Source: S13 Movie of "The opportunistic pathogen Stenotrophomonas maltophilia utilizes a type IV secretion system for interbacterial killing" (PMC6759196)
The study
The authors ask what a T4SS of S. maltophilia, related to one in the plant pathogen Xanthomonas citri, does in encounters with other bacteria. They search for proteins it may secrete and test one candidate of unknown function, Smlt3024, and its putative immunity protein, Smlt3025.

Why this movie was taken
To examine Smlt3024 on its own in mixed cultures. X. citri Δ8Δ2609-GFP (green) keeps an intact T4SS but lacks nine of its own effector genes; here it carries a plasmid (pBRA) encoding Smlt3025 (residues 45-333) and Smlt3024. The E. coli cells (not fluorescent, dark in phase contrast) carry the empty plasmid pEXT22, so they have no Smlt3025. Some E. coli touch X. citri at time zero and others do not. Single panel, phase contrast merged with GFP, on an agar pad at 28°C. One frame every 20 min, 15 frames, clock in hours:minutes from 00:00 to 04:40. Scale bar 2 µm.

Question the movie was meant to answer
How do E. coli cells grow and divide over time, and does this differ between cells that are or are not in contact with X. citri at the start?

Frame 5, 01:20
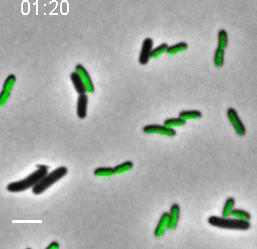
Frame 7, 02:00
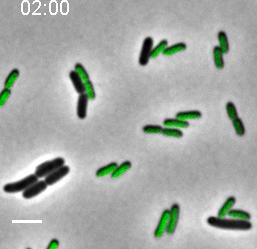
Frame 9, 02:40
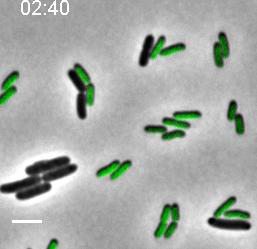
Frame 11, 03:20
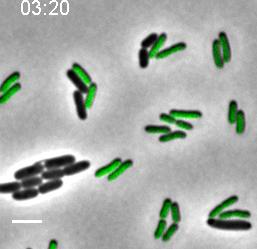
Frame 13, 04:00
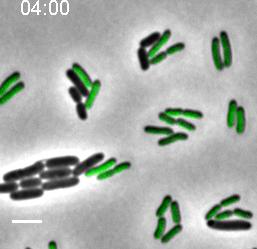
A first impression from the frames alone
Two targets recover growth while contact with proliferating X. citri persists. The frames show growth rising from nearly nil to roughly 12-20% per 40 min although X. citri never leaves and even gains contact area; the third target does not recover. If delivery depended only on contact, continued contact should keep inhibiting. I infer possible exhaustion or shutdown of delivery, a burst of transfer at first contact, target adaptation through an envelope stress response, or toxin turnover. Recovery of growth under unbroken contact is not explained by the background.

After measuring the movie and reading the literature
Touched E. coli stall, then grow slowly
In one field, two of three E. coli units touching toxin-delivering Xanthomonas barely grew for about 100 minutes, then sped up while still touched, but only to about 40-50% of the early growth rate of the one untouched lineage, so this is a partial speed-up of unknown cause and not a full recovery.

What cannot be tested comes first: nothing in these movies reports effector delivery or target stress, and no movie shows sensitive E. coli touched by Xanthomonas carrying empty plasmid. The cause of the change is therefore open.

The change itself is real in 2 of 3 touched units. The early-divided pair did not grow for 100 min (-0.1±0.4% per 40 min), then grew at 5.6% and finally 16.6%. The flank-touched cell was slow from the start (6.4%), rose to 13.5% and levelled at 12.6%. The third target stayed flat, and the one untouched lineage grew at 35.6%, later 26.4%, so the method sees both growth and its absence. Cell lengths agree. A background change near frame 6 inflates one interval but not the fits within windows. Visible apposition increased, though light microscopy cannot show engaged envelopes.

"Recovery" overstates it. Final doubling times of 180-230 min are about 40-50% of the early untouched rate, or 50-65% of its later rate, and match the authors' mean for touched cells, 173±71 min. The early stall is the unusual phase.

Controls narrow the cause of the stall. In S14, 6 of 6 immune touched cells lengthened by about 35% or more in 40 min, though a focus step may add to this; the sensitive units gained about 0-8%. A lag from the pad or from contact alone is therefore unlikely. In S12, where E. coli make the toxin themselves, 2 of 2 colonies kept growing, starting slower than they continued (252 to 139-152 min; 172 to 119-138 min). Toxin-free S10 and S11 show no slow start. Slow growth with toxin present, rising early, needs no change in delivery. Against this reading, S12 colonies never stall and later slow again, so the depth of the stall and its end stay unexplained.

Falling delivery is possible: expression is leaky and no antibiotic is present, and one newly touched cell kept growing. Against it, the X. citri T4SS is reported as constitutive (PMC7286519). The third cell is weak evidence, since non-dividers occur in every column of Fig 5C.

The paper pools division times and plots no growth against time. The nearest opened study, contact-dependent inhibition on agarose, found varied slowing and modelled recovery only after contact is lost (PMC6839403). My searches found no speed-up under continued contact. Splitting the authors' roughly 100 tracked cells into first and later intervals, against the empty-plasmid attacker, would test it.

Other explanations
1. Falling delivery (about 25%). FOR: no antibiotic during imaging and leaky plasmid expression; 1 of 1 newly touched cell of the untouched lineage lengthened from 31.7 to 45.5 px over f12-15 and divided, with only about 40 min of contact. AGAINST: X. citri T4SS reported as constitutive at constant density (PMC7286519); delivery not measured.
2. Target adaptation or toxin turnover/dilution (about 15%). FOR: gradual rise in 3 growing cells. AGAINST: growth stays below the untouched rate; no stress readout.
3. Late outgrowth or cell variation unrelated to toxin (about 10%). FOR: non-dividers occur in every column of Fig 5C, including untouched; the pair's lower cell stalls although X. citri lies mainly against its sister until f7-8, unless they still shared a periplasm. AGAINST: the untouched lineage has no lag (n=1), and 6 of 6 immune touched S14 cells lengthened by about 35% or more in their first 40 min, against about 0-8% for the three sensitive units. Caution: S14 total area jumps at f1-2 (1120 to 1440), so part of that gain may be focus; one immune cell over f1-6 gives 21% per 40 min. S14 is a separate mix, and one field.
4. Lost envelope contact (about 3%): not resolvable; visible apposition increases.
5. Segmentation, focus or halo (about 2%): against it, lengths, divisions and the flat third cell.

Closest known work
PMC6759196 (source, opened): same cells, same slowing on contact; no time course of growth rate.
PMC6839403 (opened), the nearest: single-cell contact-dependent inhibition on agarose. Touched targets are slowed to varying degrees and not arrested; its model allows recovery only after contact is lost. Same: graded, varied slowing under contact. Left as new: growth rate rising during continued contact, for a T4SS effector, in 2 of 3 units.
PMC7286519 (opened by keyword): X. citri T4SS constitutive at constant density; no Smlt3024 or target recovery in passages read.
PMC10933484 (opened by keyword): X. citri effectors and immunity; no match for Smlt3024, stasis or resumed growth.
PMC11253643 (opened by keyword): Smlt3024 product binds VirD4 in a two-hybrid assay; no growth kinetics in passages read.
PMC7901873 (abstract only): survivors of a T6SS DNA deaminase accumulate mutations; different toxin and outcome.

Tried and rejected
Total area alone: the f6-7 step coincides with a background change, so window fits and lengths were used. GFP brightness as a delivery proxy: not used (display-scaled, saturated early, not an effector reporter). S14 whole-field area and long S14 tracks: unreliable from crowding and splitting of masks, so only first-40-min lengths of touched cells were compared. Late untouched rates: colony leaves the frame. New contact as a delivery test: one cell, 40 min. S12 as a full explanation of the stall: rejected, since its colonies never stall.

